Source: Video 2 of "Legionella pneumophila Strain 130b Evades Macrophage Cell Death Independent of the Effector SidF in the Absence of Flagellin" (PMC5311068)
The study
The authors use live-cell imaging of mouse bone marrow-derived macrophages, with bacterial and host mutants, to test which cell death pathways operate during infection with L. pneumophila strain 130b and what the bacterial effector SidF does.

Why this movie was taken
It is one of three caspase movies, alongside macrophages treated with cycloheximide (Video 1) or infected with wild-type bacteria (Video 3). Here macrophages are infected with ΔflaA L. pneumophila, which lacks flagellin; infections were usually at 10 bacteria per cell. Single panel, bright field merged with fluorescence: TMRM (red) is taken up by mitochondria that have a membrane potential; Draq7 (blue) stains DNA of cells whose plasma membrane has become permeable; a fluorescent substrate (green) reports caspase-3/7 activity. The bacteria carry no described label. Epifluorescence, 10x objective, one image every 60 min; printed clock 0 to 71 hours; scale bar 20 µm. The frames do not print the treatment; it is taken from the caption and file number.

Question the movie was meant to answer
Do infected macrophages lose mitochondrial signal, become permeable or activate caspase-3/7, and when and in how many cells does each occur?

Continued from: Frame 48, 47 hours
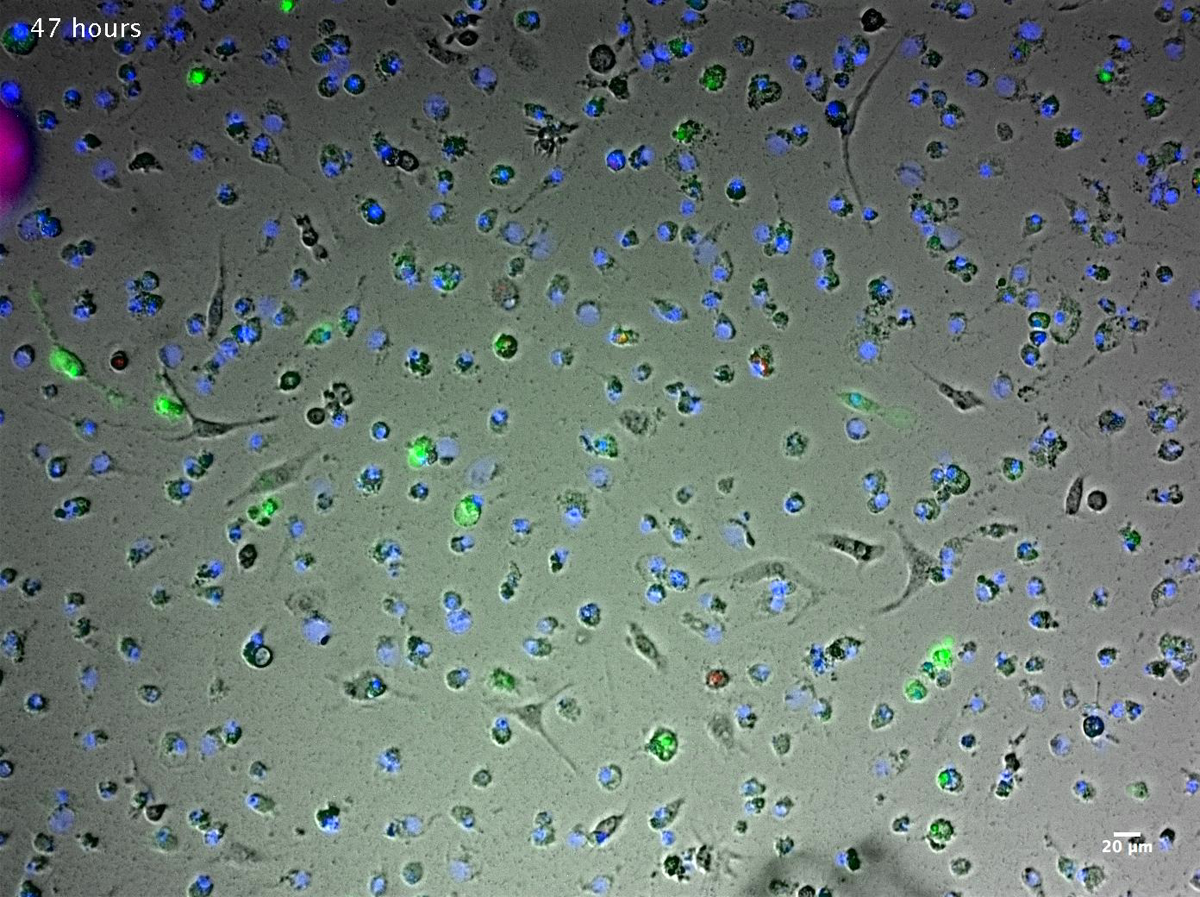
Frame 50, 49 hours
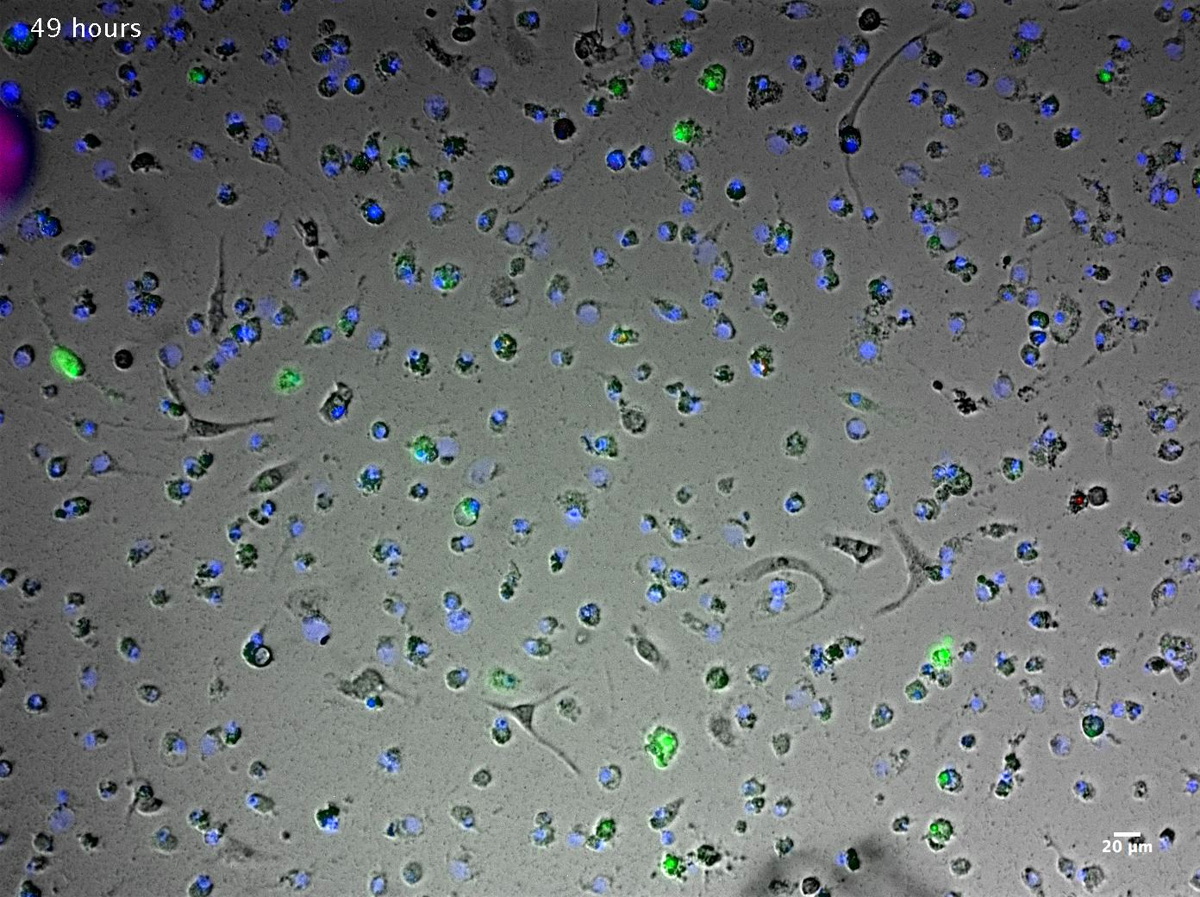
Macrophages keep leaving the small surviving pool, and depolarisation now clearly comes first in one cell: a rounded macrophage holding TMRM at 47 hours is knobbly without it at 48 and gains weak caspase-3/7 signal only at 49. Mitochondrial permeabilisation driving caspase activation would fit this order. Another macrophage goes from spindle-shaped to knobbly by 48 and caspase-positive by 49. Two other spread cells contract and bleb by 48; one breaks into small bodies, still without substrate signal, while the other shows TMRM.

A cell whose substrate signal peaks at 48 admits Draq7 as it fades at 49, as does a longer-lasting positive cell. By contrast, one strongly positive cell balloons at 49 without clear Draq7, and the brighter spread spindle cell still excludes it. General background dimming makes small declines unreliable.

The few survivors still reshape. One curves around a Draq7 body; another's body shifts from over the cell to its edge, so attachment or overlap, rather than engulfment, is possible there.

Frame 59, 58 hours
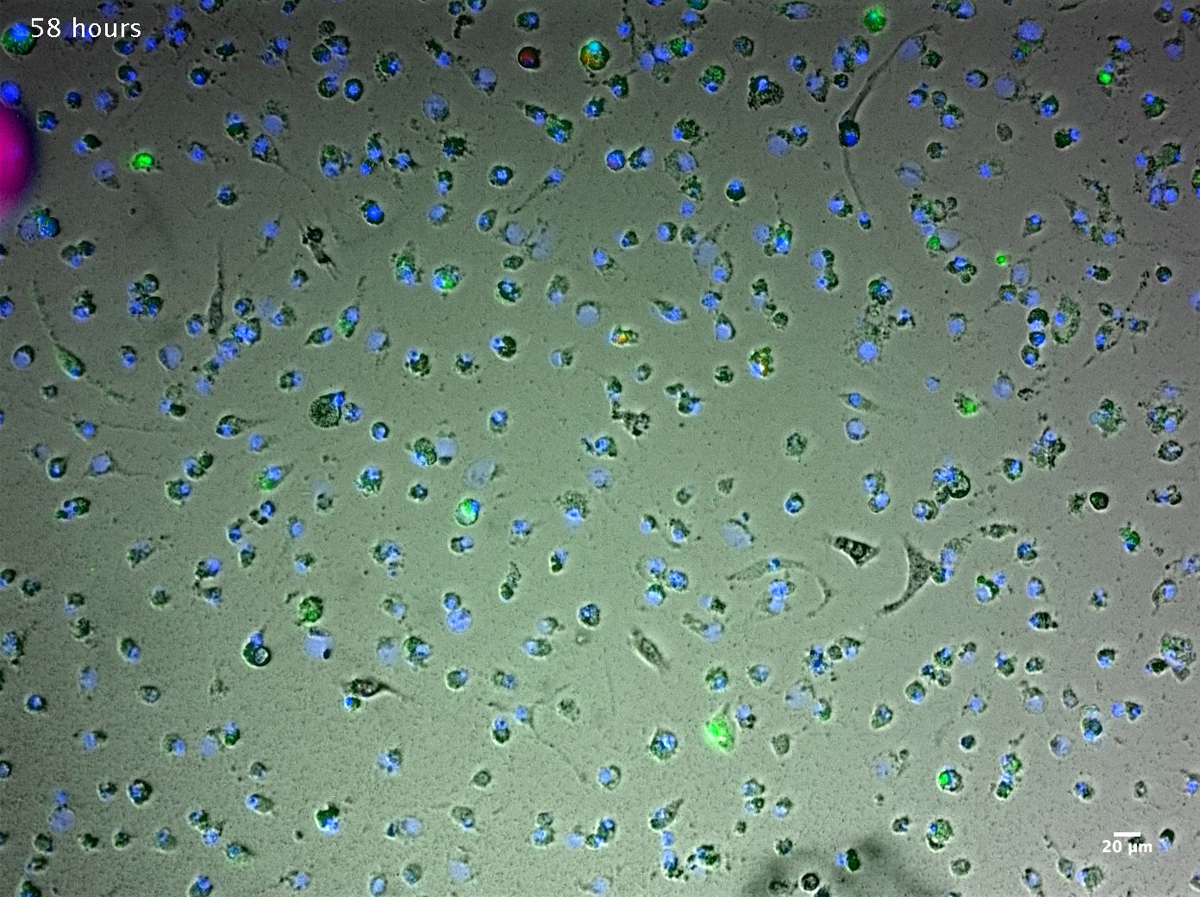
The last macrophages are dying, and several complete apoptosis while still stretched out. A three-armed cell, negative at 50 hours, shows Draq7 and faint caspase-3/7 signal together at 51 and leaves an extended corpse; whether caspases came first is unresolved. The cell that curved around a Draq7 body becomes substrate-positive at 53 to 54, then fades to a thin outline with Draq7 from about 55. The bright spindle cell loses most substrate signal and admits Draq7 by 52, some twelve hours after its signal began, so its long caspase-active phase was lethal. The spread macrophage holding a substrate-positive sphere develops signal in its own nucleus at 53 and Draq7 there at 54, while the sphere keeps its signal, as an engulfed body would. Persistent adhesion may hold these corpses open.

Contraction still occurs in others. The ballooned cell of 49 hours extrudes a glowing bubble at 50 and is Draq7-positive and fading by 52, consistent with swelling before secondary necrosis. A thinly spread cell at 56 is blebbed at 57 and caspase-positive at 58. Another rounded cell, caspase-positive at 57, carries Draq7, substrate and a TMRM-like signal at 58, so that TMRM is more likely residual dye than polarised mitochondria.

Fewer than about ten spread macrophages remain. Raised background at 58 makes faint substrate signal unreliable.

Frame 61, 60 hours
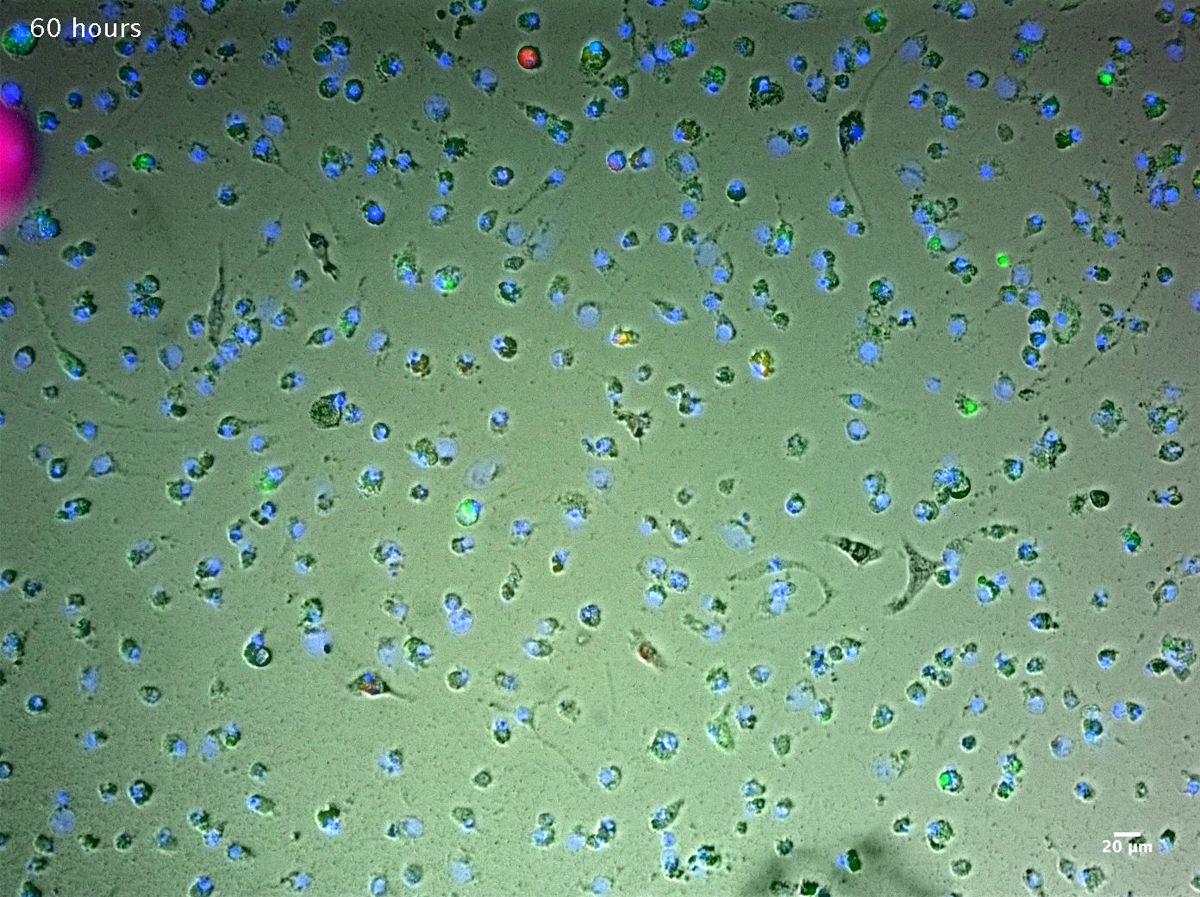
The last caspase-positive macrophages are becoming permeable, with few left to replace them. The cell that had just become caspase-positive at 58 hours loses much of its signal as Draq7 appears at 59, so it needed only about an hour. A second, brightly glowing cell also admits Draq7 at 59 as its substrate signal fades. The cell carrying substrate and TMRM-like signal at 58 keeps the Draq7 it already had, and its TMRM-like signal declines, as expected of residual dye in a corpse.

About half a dozen spread macrophages still exclude Draq7. One reshapes its arms, and two regain visible TMRM near the nucleus, suggesting polarised mitochondria. The long spindle cell now has the dark, Draq7-marked corpse it had carried pressed tightly against its body at 60. One rounded cell brightens strongly with TMRM and has no caspase signal, so it may be nearing collapse; a faint Draq7 trace within it is probably carried material. TMRM-like signal also rises in several Draq7-marked bodies while the whole background brightens, and the companion movies brighten at the same hour, so intensity alone is unreliable now.

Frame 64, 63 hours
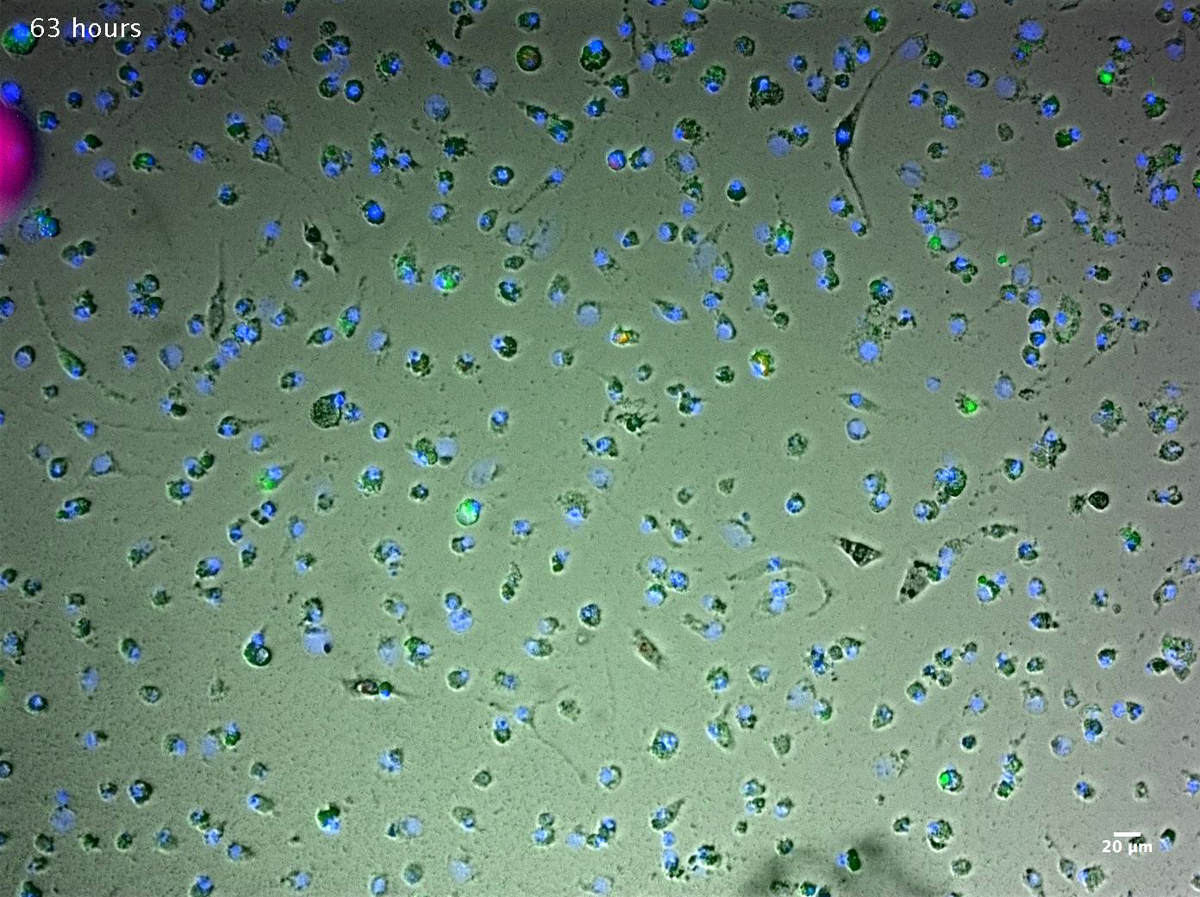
Apoptosis is now working through the last few macrophages. The rounded cell that was intensely TMRM-positive at 60 hours keeps that signal at 61, loses most of it by 62 and has only a faint trace at 63, with weak caspase-3/7 signal emerging and a small Draq7 spot becoming clearer. TMRM also fades elsewhere, but less sharply, so this cell probably depolarised as anticipated.

A branched macrophage blebs and scatters into small bodies at 61, briefly showing TMRM, then remains fragmented without clear caspase signal or Draq7. Weak or missed caspase activity is possible. A triangular cell draws in its arms and becomes compact and granular by 63, perhaps entering the same path.

The long spindle cell appears to engulf the corpse it had carried. The dark round body pressed against it at 60 hours loses its separate outline from 61, its Draq7 signal then sits inside the macrophage, and the cell body becomes thicker and darker while its long processes persist. Overlap cannot be excluded without depth, but permeability of the cell's own nucleus fits less well.

A few survivors still reshape. In one, a Draq7 body moves from over the cell toward its edge while weak TMRM remains, suggesting a living cell with a corpse attached or inside.

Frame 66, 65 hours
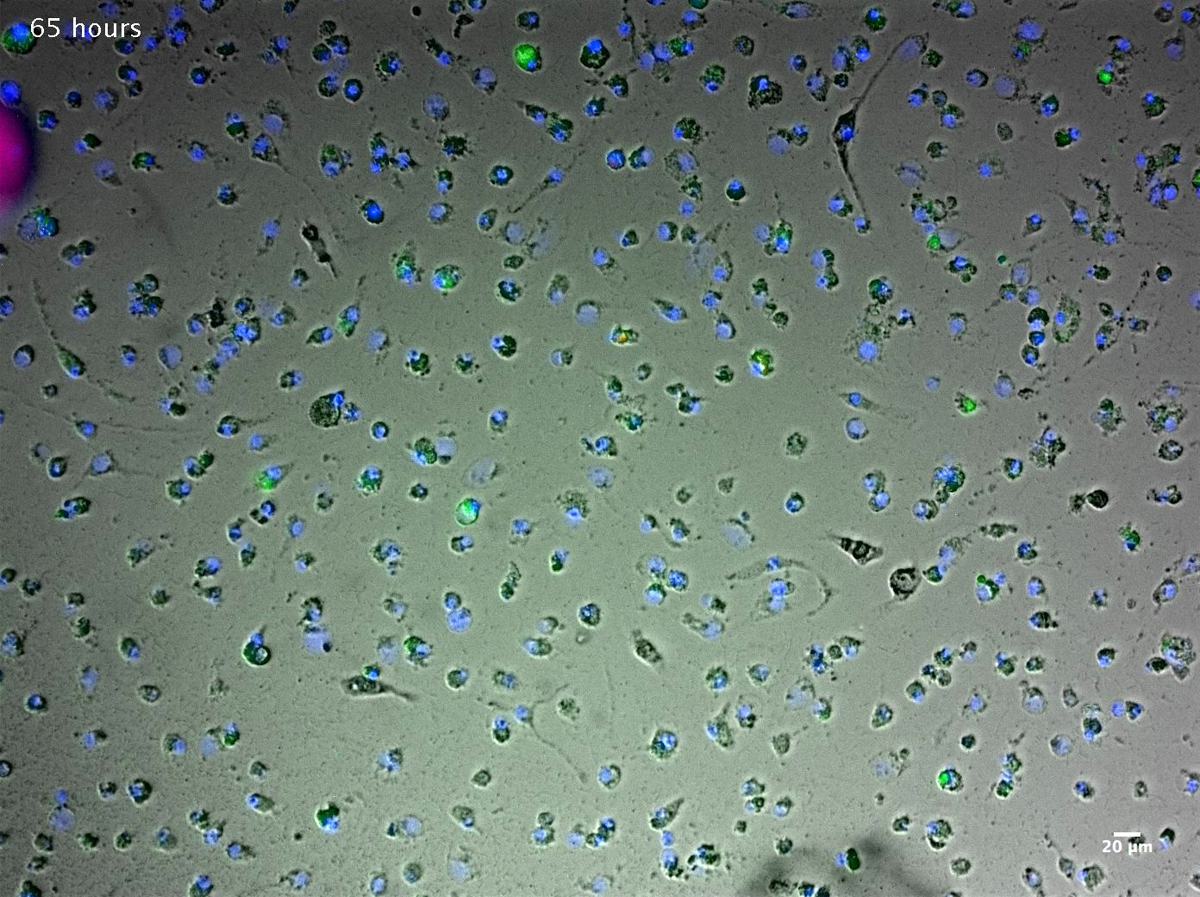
The last macrophages are still entering apoptosis, and two delayed cells now settle how they were dying. The branched cell that had broken into small bodies without substrate signal turns strongly caspase-3/7-positive at 64 hours, then admits Draq7 as most of that signal fades at 65. Fragmentation thus came about three hours before detectable executioner activity, and membrane failure followed within an hour. The rounded cell that lost its TMRM by 62 gains weak signal at 64, then glows and looks swollen at 65. Depolarisation came first here, as mitochondrial permeabilisation upstream of caspases would predict. A Draq7-marked body brightens sharply at its edge at the same time; it may be a carried corpse or its own condensed nucleus, so its permeability is uncertain.

Two spread cells contract without substrate signal or Draq7 of their own: a spindle is compact and knobbly by 65, and the triangular cell that had drawn in its arms is now round. A two-lobed survivor elongates again.

The Draq7 signal in the long spindle cell shifts to the edge of its reshaping body, as an engulfed or attached corpse would. TMRM is too faint to judge the other survivors.

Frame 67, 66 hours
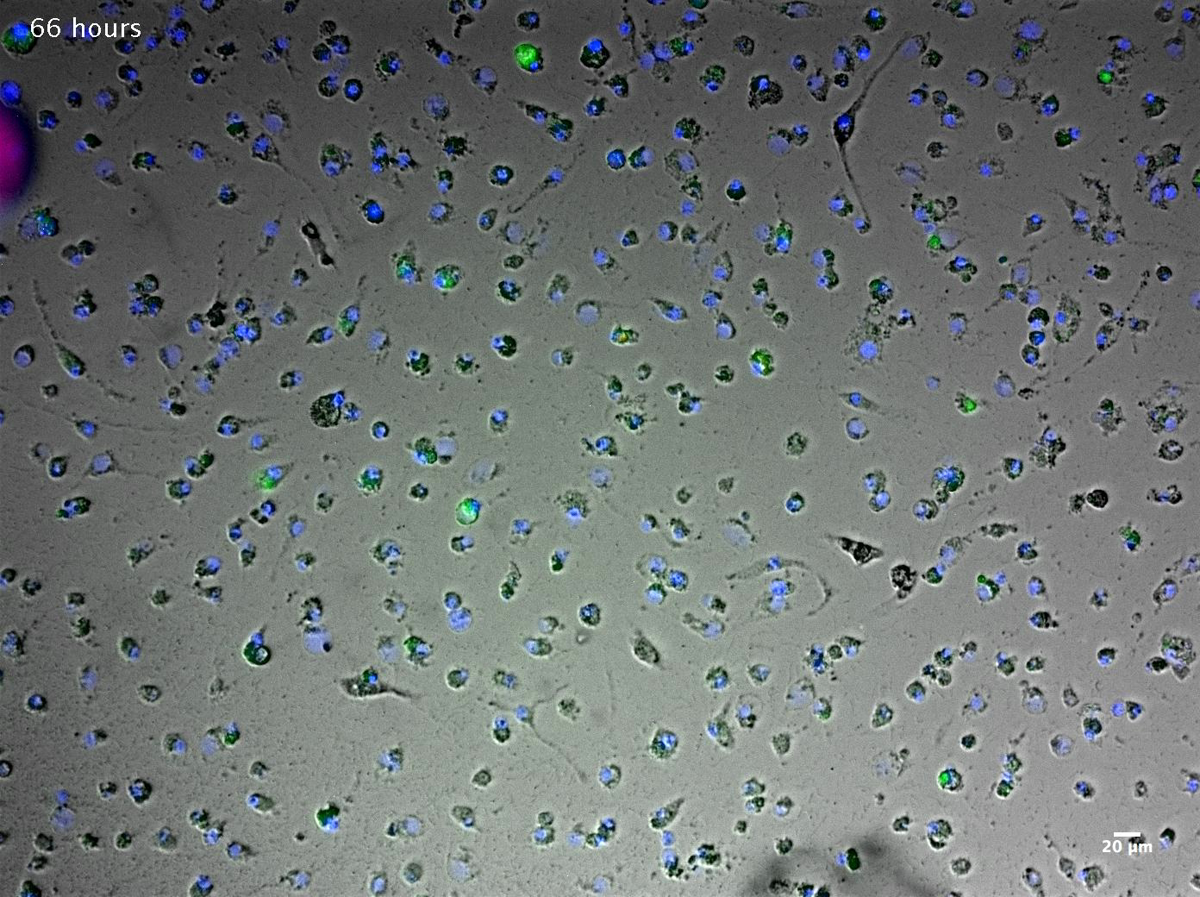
The remaining macrophages move a little further along the same path, with no new caspase-3/7-positive or clearly permeable cell this hour. The survivor that had drawn in its arms and rounded by 65 hours is now dark and knobbly, so blebbing follows contraction within about an hour, still without substrate signal or Draq7. The compact, knobbly cell from 65 hours also remains negative for both, in line with earlier cells that blebbed well before detectable caspase activity.

The swollen cell that lost TMRM by 62 hours stays strongly caspase-positive. Its Draq7-marked body stays compact and to one side while the substrate signal fills the rest. Because substrate signal usually collapses once a cell leaks, this fits an intact cell with an attached corpse, but Draq7 entry into its own displaced nucleus is not excluded. The background is dimmer, so small losses elsewhere mean little.

In the long spindle cell, the Draq7 signal returns from the edge to the middle of a narrower body, which suits a mobile, engulfed corpse better than a fixed permeable nucleus. A few other survivors make small shape changes.

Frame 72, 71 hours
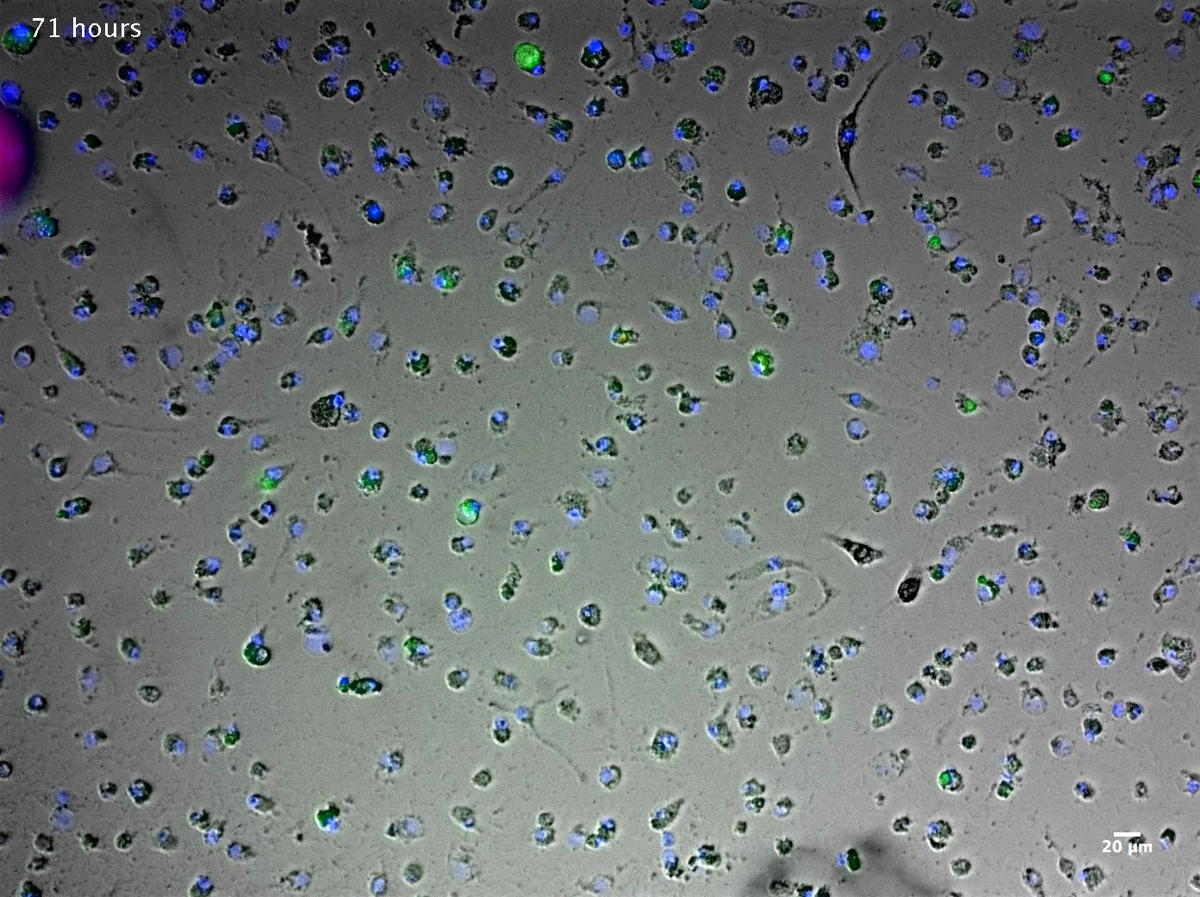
Apoptosis claims several of the last macrophages, and one runs the whole course in about three hours. Still spread beside a Draq7 body at 67 hours, it contracts by 68, becomes strongly caspase-3/7-positive with a glowing bubble at 69, then admits Draq7 and loses most signal by 70. A dark knobbly cell gains faint signal at 68, peaks at 70 and has mostly lost it by 71 as faint Draq7 appears. Another dark rounded cell turns weakly positive at 71.

Other cells stall. One fragments at 67 without detectable caspase activity, while the ballooned cell keeps its strong caspase signal with a compact Draq7 body at its edge. A blebbed macrophage becomes smoother and oval with a tail by 71, so blebbing alone does not prove imminent death. The long spindle cell keeps reshaping as its Draq7 spot shifts and shrinks, favouring an engulfed corpse.

By the end Draq7-marked corpses dominate and few spread macrophages remain. They died asynchronously by two routes: lysis-like permeability without detected caspase activity, commonest in the first 20 hours, and caspase-positive apoptosis with secondary necrosis, commoner afterwards. Infection per cell, and its causal role, remain untested here.

